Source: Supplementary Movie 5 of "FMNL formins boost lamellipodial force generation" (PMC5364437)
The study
The authors ask what two formins, FMNL2 and FMNL3 (proteins that nucleate and elongate actin filaments), do in lamellipodia, the thin sheet-like protrusions at the front of migrating cells. They use B16-F1 mouse melanoma cells, among others, and reduce the formins by RNA interference or gene editing.

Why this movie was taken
To measure actin network assembly in lamellipodia by fluorescence recovery after photobleaching (FRAP). Two panels, each labelled: left, a mock RNAi (control) cell; right, a cell treated with FMNL2/3 RNAi, one shRNA that targets both formins. Cells migrate on laminin and transiently express EGFP-actin, shown in greyscale (brighter means more EGFP-actin). Selected regions within the lamellipodium are bleached with a 405 nm laser; the exact region and moment of bleaching are not labelled in the frames seen. Widefield epifluorescence, one frame every 3 s, 30 frames, clock (min:s) from 00:00 to 01:27. Scale bars 10 µm.

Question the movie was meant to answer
How does the EGFP-actin signal in the lamellipodium change over time after bleaching, and how do the control and knockdown cells compare?

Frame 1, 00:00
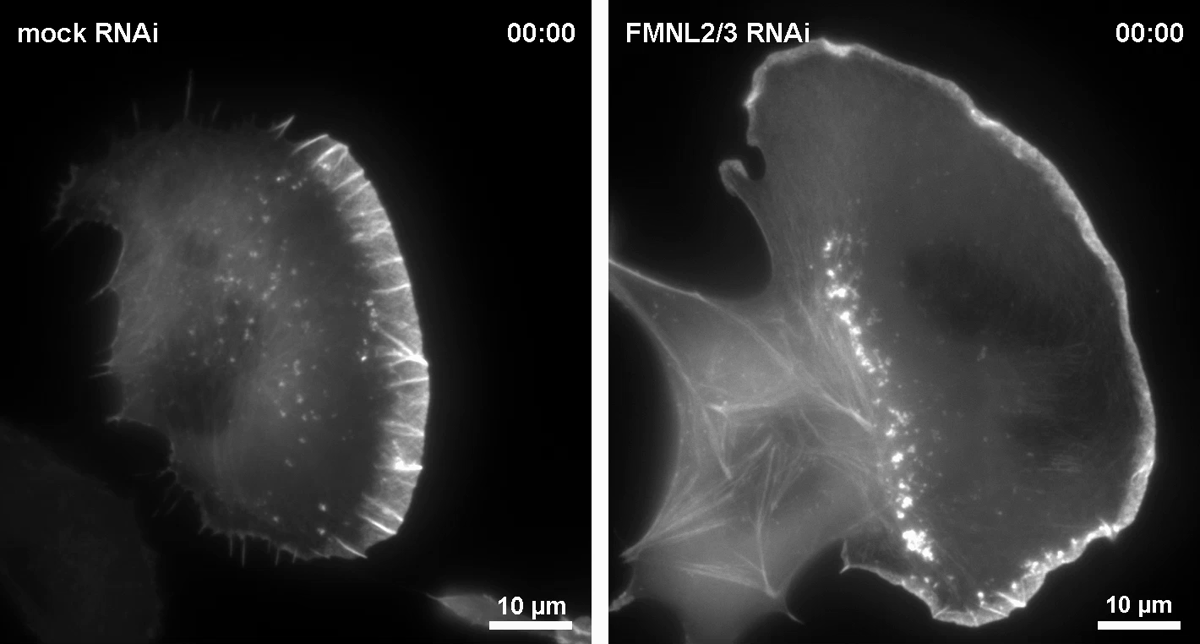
Both melanoma cells are polarised on laminin, each pushing out a lamellipodium, a thin sheet built by actin polymerising against the front membrane. In such sheets, Arp2/3 complex, activated by WAVE downstream of Rac, is known to branch new filaments, while elongators such as formins and Ena/VASP extend barbed ends at the membrane. The network flows rearward relative to the tip and disassembles toward the lamella, returning monomers for reuse. FMNL2 and FMNL3 act at this front, so their loss could change how many filaments form or how fast they grow.

Bleaching EGFP-actin marks existing filaments dark; fresh bright subunits should then enter at the tip, and the inward spread of the bright zone reports assembly rate.

The control cell holds a dense actin band about 5 µm deep along its convex front, crossed by microspikes, the bundles embedded in the sheet. The knockdown cell still builds a continuous lamellipodium, but its band is only about 2 µm deep, with few distinct microspikes, which suggests fewer or shorter-lived filaments, though this is one cell per condition. EGFP-actin puncta further back, clustered in the knockdown cell, are probably actin on vesicles or small adhesive structures. Neither front shows a clear bleached gap, so this looks like the pre-bleach steady state.

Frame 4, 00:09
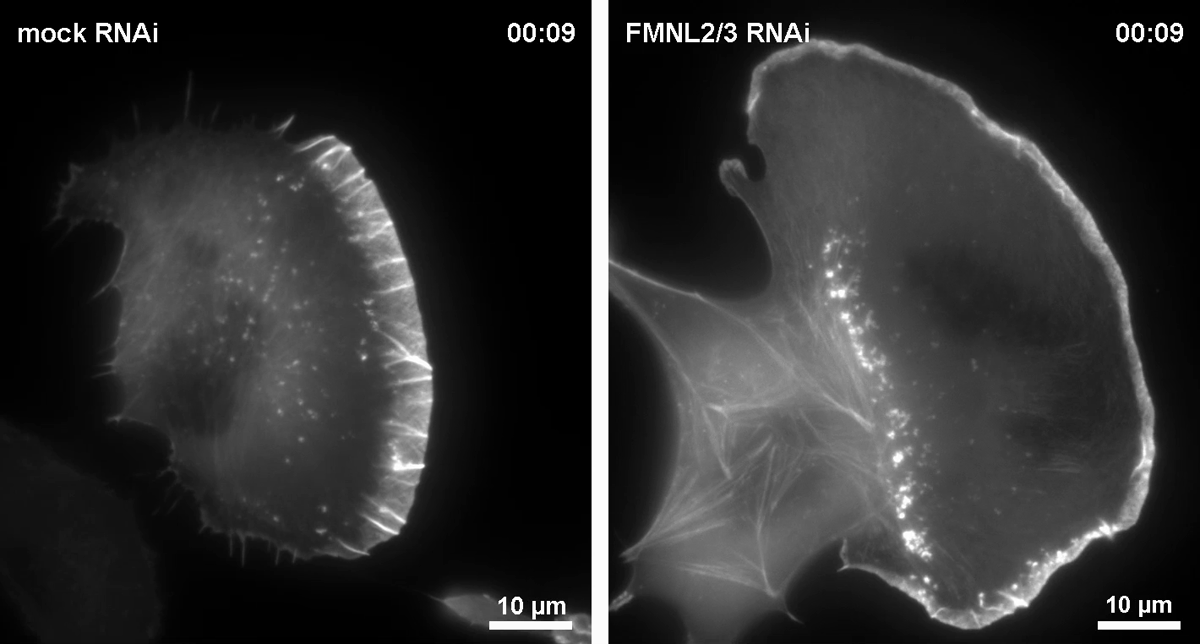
Both cells remain in the steady state that the bleach will test: neither lamellipodium shows a bleached gap, so there is no recovery to read yet. The control front creeps outward smoothly by about 0.35 µm in 9 s, a little over 2 µm/min, while its actin band stays about as deep as before. Tip assembly must therefore be roughly matched by disassembly at the band's rear. The microspikes keep their places along the edge and advance with the sheet, whereas puncta just behind it hardly move, so those puncta are probably not carried in the lamellipodial network.

The knockdown front makes no net advance. Some stretches push out by about 0.3 µm while others pull back by as much, and along one stretch the edge dents inward beside a bright fold. Its band stays thin throughout, so thinness is persistent here rather than a momentary retraction. Fewer filaments pushing on the membrane could explain the weaker, uneven protrusion, but edge speed alone cannot separate slow assembly from assembly offset by rearward flow.

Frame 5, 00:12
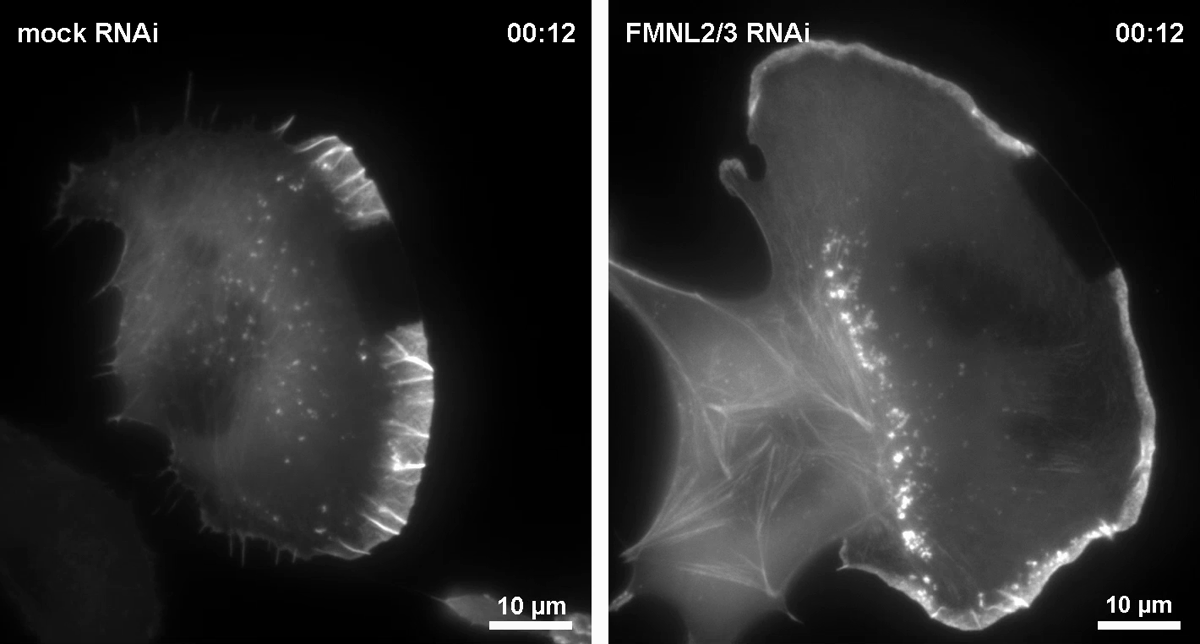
Both lamellipodia have just been bleached, so the filaments already in those stretches are now dark and new assembly can be read against them. The dark zone runs about 12 µm along the control front and roughly 17 µm along the knockdown front. In each cell it reaches behind the actin band, so soluble EGFP-actin there was probably bleached too and must be replenished by diffusion from the cell body.

The network itself seems intact: the front contour stays continuous across each gap, and flanking microspikes keep their positions. A very faint thin line already traces the membrane in both gaps. This is probably the first fluorescent subunits joining barbed ends at the tip, since the gap interior stays dark, though residual unbleached signal could contribute. It shows no clear difference in assembly rate yet. The knockdown cell's thinner band leaves less depth over which to follow a returning bright zone.

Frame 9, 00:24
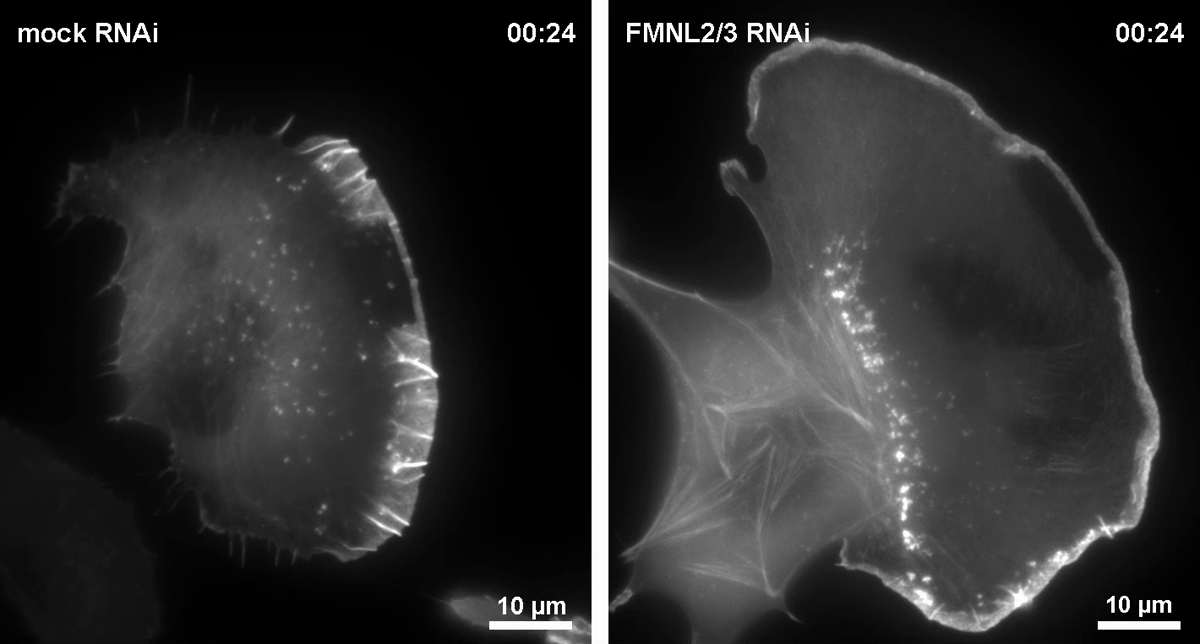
Both cells are rebuilding their lamellipodial networks from the front. Fluorescent subunits join barbed ends at the membrane while older, bleached filaments stay dark behind them. The faint line at the edge has thickened steadily into a continuous rim about 1 µm deep in each cell, which supports reading it as tip assembly. The rims deepen at nearly the same pace, about 3.5 µm/min from 00:18 to 00:24, so no rate difference shows while both bands are still filling. The control edge advanced only about 0.4 µm, so part of its rim depth probably reflects rearward flow.

In the control, the dark network still fills most of the band depth, and brighter points along the rim are probably microspikes elongating at their tips. The knockdown rim already spans much of its shallow band, so near-complete recovery there need not mean faster assembly. Beside its bleached stretch, the bright fold of actin at the dented edge fades as the contour smooths.

Puncta light up again within the control's bleached zone in 3–6 s, several at the sites they held before bleaching. They therefore probably exchange actin locally, much faster than the network behind the tip. Diffusing actin partly refills the dark interior, more evidently in the knockdown.

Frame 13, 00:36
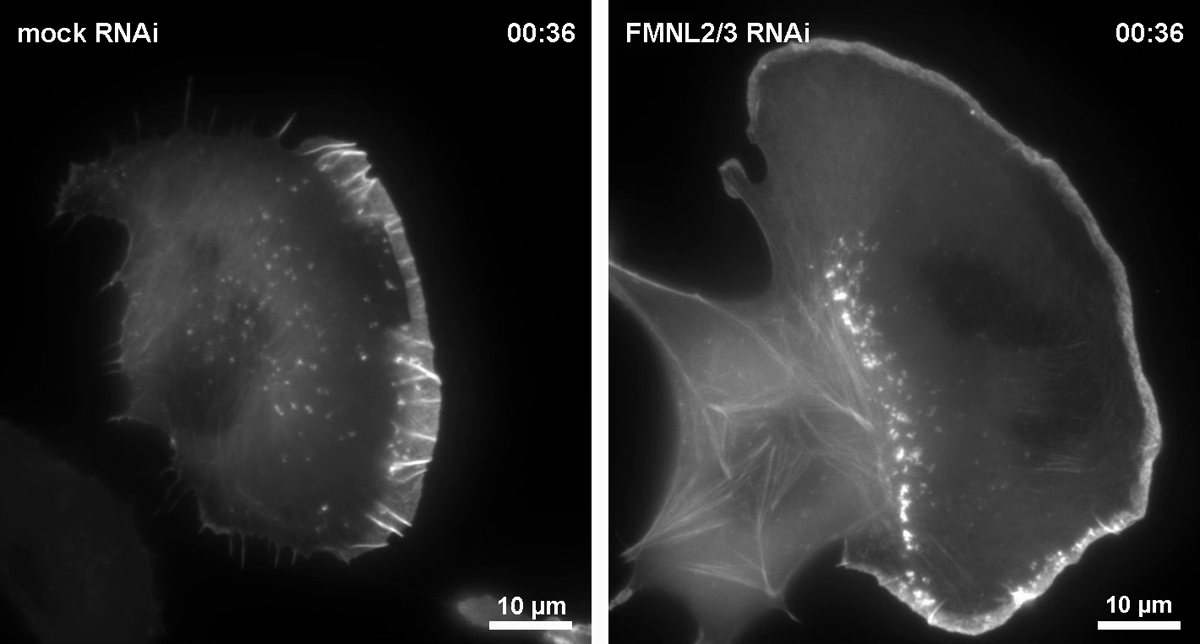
Both lamellipodia keep assembling from the membrane inward, and in the control this now separates new network from old. Its fluorescent rim has roughly doubled, from about 1 to 2 µm deep in 12 s, a growth of nearly 5 µm/min. The front advanced about 0.4 µm and the boundary with the bleached network slid back by about 0.5 µm, so assembly feeds protrusion and rearward flow about equally. Short bright bars now cross the rim and have lengthened as it deepened, supporting the earlier reading of microspikes growing at their tips alongside the sheet. The fluorescent sheet on the flanks still reaches much deeper than the rim, so the control band is only partly renewed.

In the knockdown, the new rim now nearly matches its neighbours in depth and brightness, and the dark area behind it has largely refilled, probably by diffusing actin. The shallow band is therefore almost fully replaced in about 24 s. Its edge does not hold still meanwhile: one half of the stretch pulls back by about 0.2 µm at 00:30 and the other at 00:36, each in a single 3 s step. Once full, the band's depth reports where filaments disassemble as much as how fast they grow, so this cell still offers no clean rate comparison.

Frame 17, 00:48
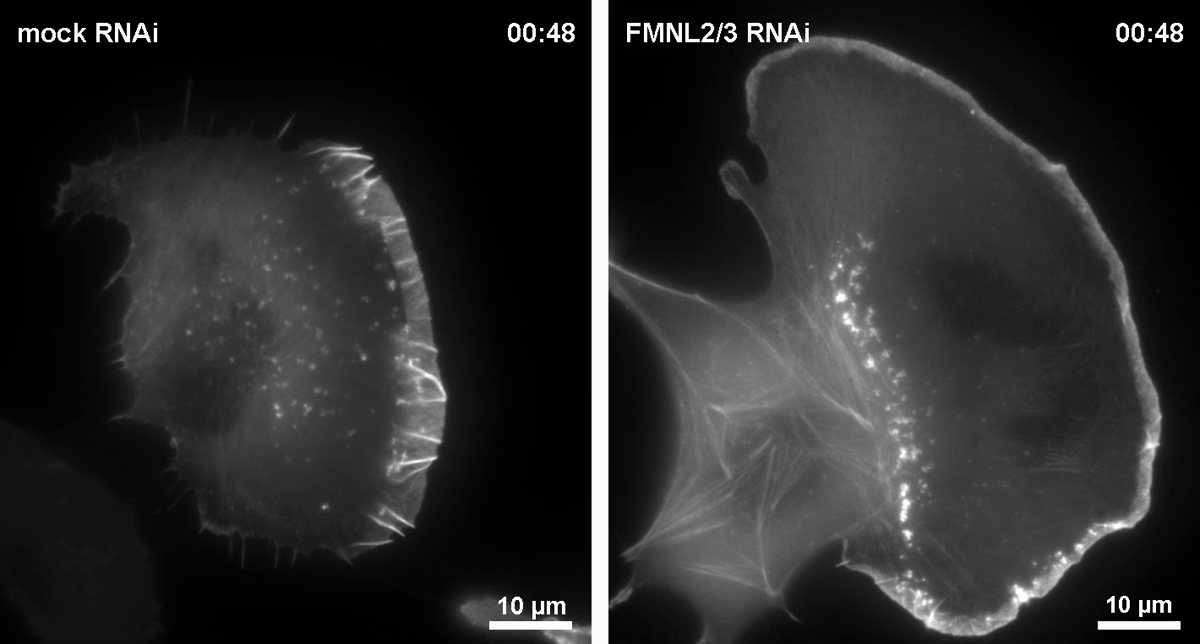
The control cell keeps adding filaments at its front, and the new network is still shared between protrusion and rearward flow. The fluorescent rim deepens from about 2 to nearly 3 µm in 12 s, between 4 and 5 µm/min. The front advances about 0.4 µm, while the boundary with the bleached network moves back over the substrate by about 0.5 µm. Adhesion to laminin therefore does not fully anchor the network here. Microspikes crossing the rim lengthen with it. Next to the bleached zone, one bundle bends strongly as its tip slides about 2 µm along the edge and meets the tip of a straighter microspike. Its rear moves much less, so a bundle held in the network and growing against the membrane could buckle this way. The rim is still only about half as deep as the flanking sheet.

The knockdown rim stays thin and now blends with its neighbours. A kink in its edge, marked by a bright fold or short oblique bundle, travels more than a micrometre along the front. The edge advances about 0.2–0.3 µm overall, so most continued assembly would have to be balanced by rearward flow and disassembly, but its fluorescence no longer resolves the rate.

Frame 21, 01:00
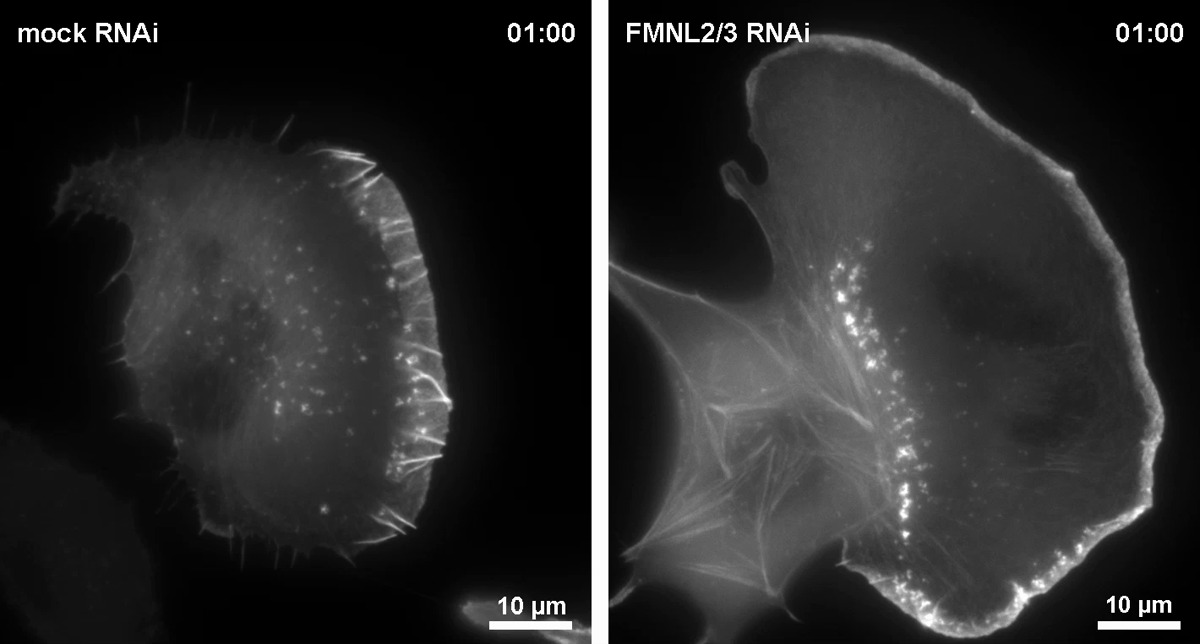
The control cell keeps renewing its lamellipodium from the tip, at a nearly steady pace. The fluorescent network deepens from about 3 to 3.5–4 µm in 12 s, about 4–5 µm/min. The front now advances about 0.7 µm in this stretch, faster than before, while texture in the new sheet drifts rearward at only about 1 µm/min. A larger share of assembly has thus become protrusion, although rearward flow continues. A firmer grip of the network on the substrate could cause such a shift, but nothing here reports adhesion. The rear boundary is becoming less even as fixed puncta appear along it. Microspikes lengthen with the sheet, and the bent bundle still shares its tip with the straighter neighbour it met. Renewal is still incomplete compared with the deeper flank.

The knockdown front advances about 0.2 µm on average, and its kink moves another micrometre or more along the edge. The front advances ahead of the kink and drops back slightly once it has passed, so local protrusion is brief. The band stays thin, which suggests that filaments disassemble or leave it close behind the tip.

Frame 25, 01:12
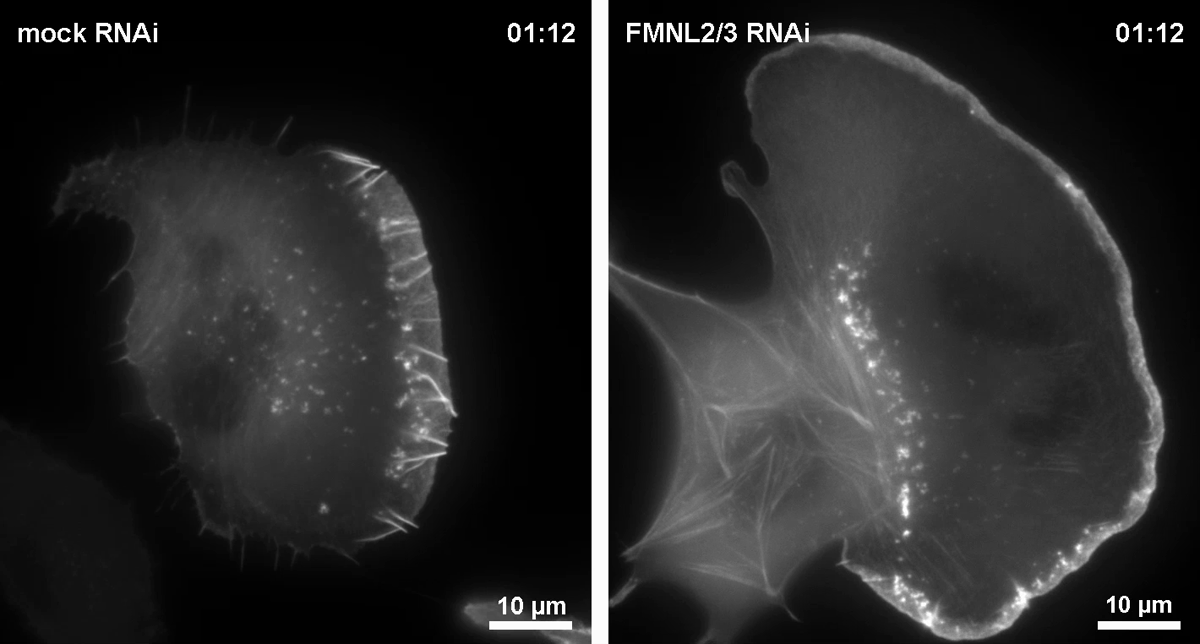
The control cell has now renewed most of the depth of its lamellipodial network. The fluorescent sheet in the bleached stretch reaches about 4.5–5 µm back from the tip, a little short of the flanking sheet, which has itself deepened to 5–6 µm and dimmed. Averaged over the minute since bleaching, growth is between 4 and 5 µm/min. The front advances about 0.6 µm here while the sheet's texture drifts rearward at about 1 µm/min, so protrusion takes up most of the assembly but not all of it. From here, band depth will increasingly reflect disassembly at its rear as well as growth at the tip.

The bent bundle's tip slides about 1 µm along the edge, past the straighter neighbour it had met, and another tip drifts the same way. Oblique bundles elongating against the membrane would drift sideways like this; in fibroblasts, lateral drift of bundles slows when rearward flow is reduced [PMC7296148].

The knockdown front advances only about 0.1 µm overall and keeps its thin band, while its bright kink moves on along the edge and brightens. Only a few short oblique streaks cross the band. Its recovery adds no new rate information.

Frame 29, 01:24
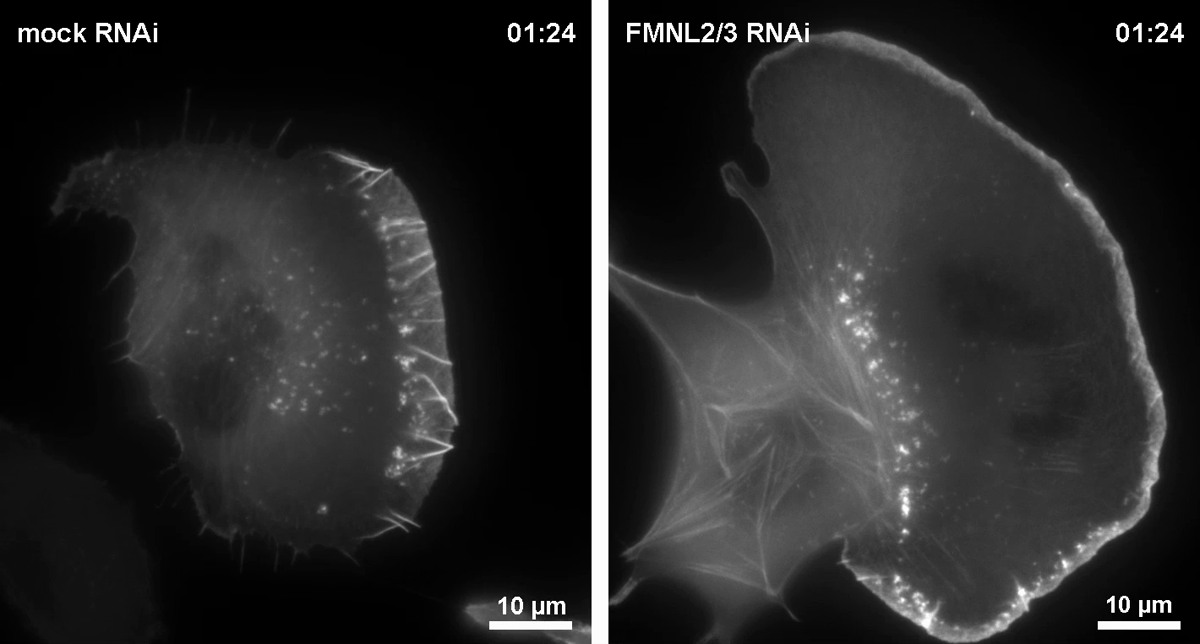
The control cell has now rebuilt nearly all the lamellipodial network it lost to bleaching. The fluorescent sheet in that stretch reaches about 5–6 µm behind the tip, and its rear blends into the flanks, where puncta are fixed in place. The front still advances, by about 0.65 µm here, and the sheet behind it keeps drifting rearward at about 1 µm/min. With turnover at the rear taking over, depth no longer gives a clean growth rate.

Microspikes keep rearranging. The bent bundle's tip slides nearly another micrometre along the edge. Below it, two tips that were separate meet within about 6 s and stay joined as a V while the front advances. The lower of these leans the other way and slides in the opposite direction, so each tip moves along its own tilt. This supports the idea that oblique bundles drift sideways as they elongate. Crosslinkers such as fascin could then hold merged tips together.

The knockdown front advances by about 0.2 µm, its kink still moving along the edge, and keeps its shallow band. Its tip therefore still assembles actin without FMNL2/3 at normal levels, but sustains a thinner network; one cell cannot establish a rate difference.

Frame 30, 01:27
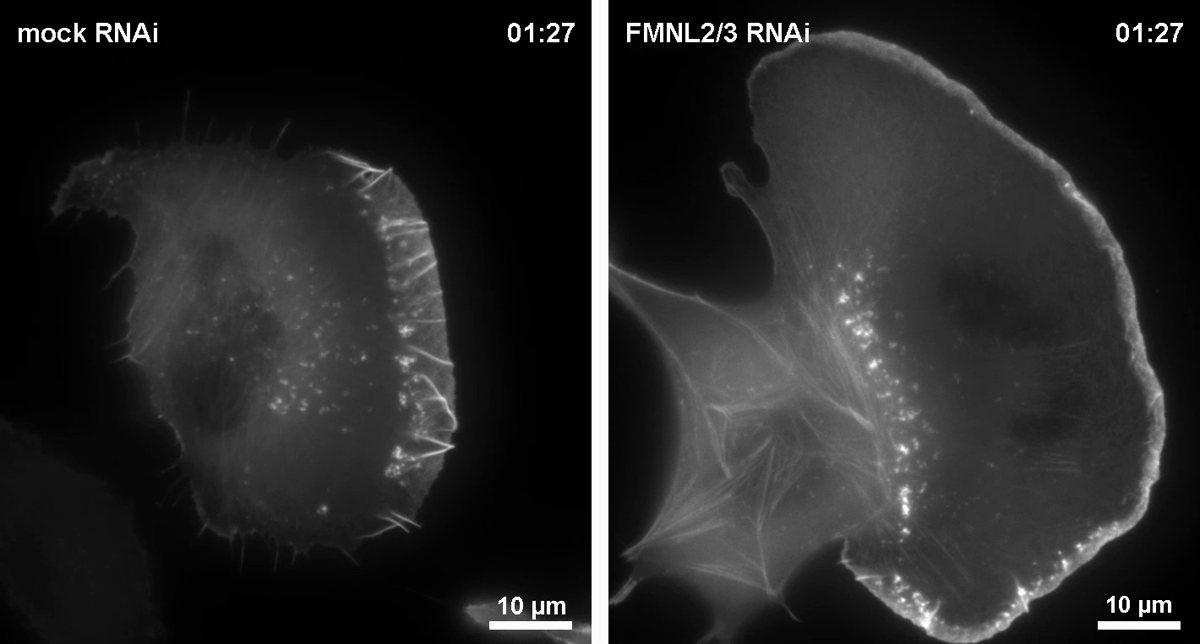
Neither lamellipodium changes beyond small edge shifts in these last 3 s. In the control, the joined microspike tips stay together as a V and the rebuilt sheet keeps its depth, with no bleached gap left.

The knockdown band also keeps its depth of about 2 µm, with puncta in place well behind it. Short oblique streaks cross the band where the edge bends in both frames, so bundles are sparse in this front rather than wholly absent, although small folds could look similar.

Both cells therefore replaced their networks from the tip. If the early growth rate of about 3.5–4.5 µm/min holds in both, subunits would stay more than a minute in the control band but only about half a minute in the knockdown's. FMNL2/3 loss may thus leave a network that disassembles sooner, more than it slows growth at the tip. That is a guess from one cell per condition, and the knockdown's thin band limits the rate estimate.

